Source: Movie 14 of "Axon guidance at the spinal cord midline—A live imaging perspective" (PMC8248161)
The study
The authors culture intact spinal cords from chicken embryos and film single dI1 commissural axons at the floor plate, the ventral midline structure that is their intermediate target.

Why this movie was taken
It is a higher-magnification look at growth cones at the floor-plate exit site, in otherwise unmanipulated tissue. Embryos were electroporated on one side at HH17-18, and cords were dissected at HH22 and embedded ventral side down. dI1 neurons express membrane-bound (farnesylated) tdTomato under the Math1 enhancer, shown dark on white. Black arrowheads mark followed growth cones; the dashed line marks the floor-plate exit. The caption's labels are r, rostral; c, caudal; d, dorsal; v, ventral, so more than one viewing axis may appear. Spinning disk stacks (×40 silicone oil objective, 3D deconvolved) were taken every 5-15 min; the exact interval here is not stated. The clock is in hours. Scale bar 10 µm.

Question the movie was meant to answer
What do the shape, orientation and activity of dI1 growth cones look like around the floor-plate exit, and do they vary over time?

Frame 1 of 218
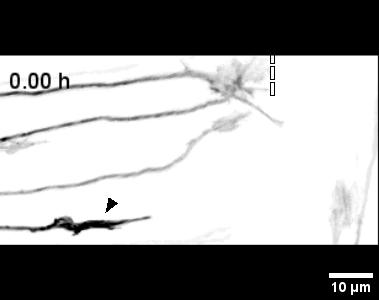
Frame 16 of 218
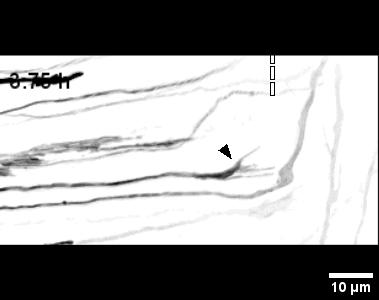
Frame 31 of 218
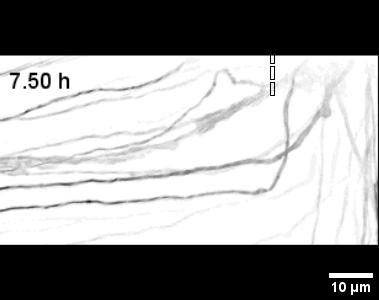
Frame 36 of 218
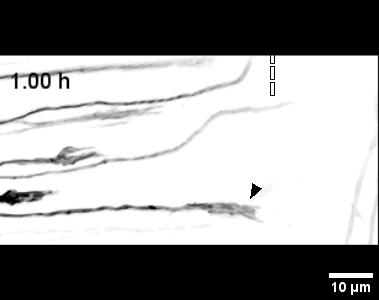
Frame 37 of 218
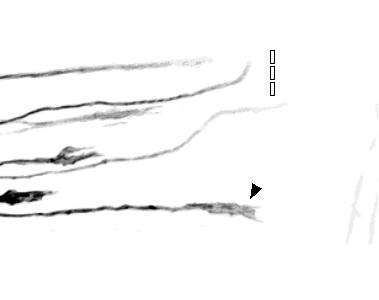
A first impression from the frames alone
Growth cones may choose the longitudinal axis before choosing a direction on it. Seen: the second growth cone has protrusions in nearly all directions around 5.0 h. By 5.75 h its long straight filopodia are mostly parallel to the border, pointing both ways across roughly 25 µm, and it takes one side only by 6.0-6.25 h. The first also spread perpendicular to its shaft on both sides before losing one. Inference: alignment (perhaps a physical track, basal lamina or earlier longitudinal axons) and polarity (graded cues such as Wnt or Shh, suggested by other work) could be separate steps.

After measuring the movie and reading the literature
Axon tips reach both ways, then turn headward
After crossing the spinal cord midline, some chick axon tips stretched toward both head and tail before committing headward (3 of 6 measured clearly did), a stage the authors already reported, but one leaned headward first, so a fixed "axis first, direction second" order is not shown.

The decisive tests of the first reader's idea, minute-scale imaging and scoring filopodia while cues are disturbed, cannot be run on these files. The order test that can be run is mixed: of six growth cones, three show alignment with the cord's long axis without rostral bias, two are undetermined, and one shows the opposite order.

dI1 axons cross the chick floor plate with slim growth cones and then turn headward. The second growth cone here does broadly what was described. Between 5.0 and 6.25 h it passes from a star, through a spindle along the border, to a wholly rostral growth cone. At 5.75 h it is rostrocaudal and nearly balanced at every threshold (E 0.56 to 0.92, P -0.12 to 0.26), its tips up to 27.5 µm apart. But at 5.25 h it leaned caudally, and its shape measures at 5.0 and 5.5 h are not robust. The first growth cone is a poor second example: its bias at 1.5 h depends on threshold, it then turns out rostral, and a neighbour overlaps its caudal side.

In Movie 8 a growth cone leans caudally, then mildly rostrally, becomes a T, and 15 min later only the rostral branch is left. In Movie 7 the first cell makes a balanced cross, then is rostral at the next frame, though its outline becomes less elongated as it does so. The fainter second cell failed the threshold test. In Movie 6 the rostral lobe comes before elongation along the cord at every threshold. Regions were drawn by hand and frames are 15 min apart.

The authors already report this stage. All 305 growth cones sent long filopodia both ways before turning, 16% split transiently, and orientation changes by about 90° at exit. Figure 10h-j shows these very cells and Figure 13 draws the sequence. Figures 3, 7 and 8 add trajectories, timing and speed, not filopodial direction.

Cause and mechanism are untested. Fzd3 knockdown yields caudal turns, but also stalls, and zebrafish fzd3a or vangl2 mutants turn at random yet keep growing. This makes separable direction control plausible, without showing that a growth cone normally takes two ordered steps. Older axons could help alignment, though balanced spreading also occurs where none is labelled.

My conclusion: the sampling stage is real and published; a fixed axis-then-direction order is contradicted by one of six cells and unproven in the rest.

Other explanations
Probabilities are judgements and overlap.
1) Two molecularly separate steps, axis (track, basal lamina, older axons) then direction (Wnt/Shh): about 15% as an ordered mechanism. For: Fzd3 loss gives caudal turns with axons still joining the long axis; fzd3a or vangl2 loss randomises direction without stalling in zebrafish. Against: some Fzd3-knockdown axons stall with no turn; Movie 6 shows direction before axis; no filopodia were scored under perturbation.
2) Contact guidance by earlier longitudinal axons: about 20% as main cause of alignment. For: GC2's filopodia at 5.75-6.0 h lie close to a faint longitudinal axon at x about 320-335; later axons turn faster (Figure 7j, R² = 10%). Against: balanced spread in Movies 7 (first cell) and 8 with no labelled longitudinal axon at the site; unlabelled axons cannot be excluded.
3) Neighbouring axons mistaken for filopodia: likely part of GC1 at 1.75-2.25 h. For GC2 about 5%: its caudal filopodia (x 331, 341) first appear at frame 24, apart from the older line at x about 325.
4) Projection or editing artefact: under 5%; the published 90° reorientation is shown in both views and in vivo.

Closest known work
Nearest: PMC8248161 (source, opened): same cells and sequence, n = 305. Left as new is only a small count of order (3 clear, 2 undetermined, 1 opposite of 6) and the early caudal lean in 2 cells; neither establishes a mechanism.
PMC10617602 (opened at passages): Cables1 knockdown in the same live preparation gives slow, stalled or caudal turns; no filopodial angles in the passages read.
PMC5154073 (opened at passages): fzd3a or vangl2 loss randomises anterior-posterior direction of zebrafish CoPA axons that still grow far; no growth-cone time course in the passages read.
PMC5779225 (opened at passages): Shisa2 expression or loss of Wnt secretion randomises turning in rodents; fixed tracing.
PMC6166100 (opened at passages): enlarged, T-shaped sensory growth cones at the dorsal root entry zone, and one-way turns when cGMP signalling is lost; both arms normally persist, unlike here.
PMC10112904 (opened at passages): worm model, polarity first and protrusion after; two-step logic, but not axis before direction.

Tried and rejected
GC1 as a clean second example: bias depends on threshold at 1.5 h, then is rostral, with a neighbour overlapping. Movie 7 second cell: first counted as balanced, withdrawn after the threshold test (P -0.06 to 0.52), so 4 of 6 became 3 of 6. A universal axis-first order: contradicted by Movie 6. GC2 5.0 and 5.5 h as support: not robust. Edge orientation (A) as sole measure: weak in broad lamellae and for Movie 7's first cell at 3.75 h and Movie 6 at 5.25 h (A -0.01 and -0.35). In Movie 7's first cell E also falls to 0.01-0.17 as P turns rostral at 3.75 h, so shape order is not monotonic. Rotation blocks excluded as time points. Movies 9 and 24 too crowded or faint to outline reliably. Regions and shaft levels were set by hand, unblinded.

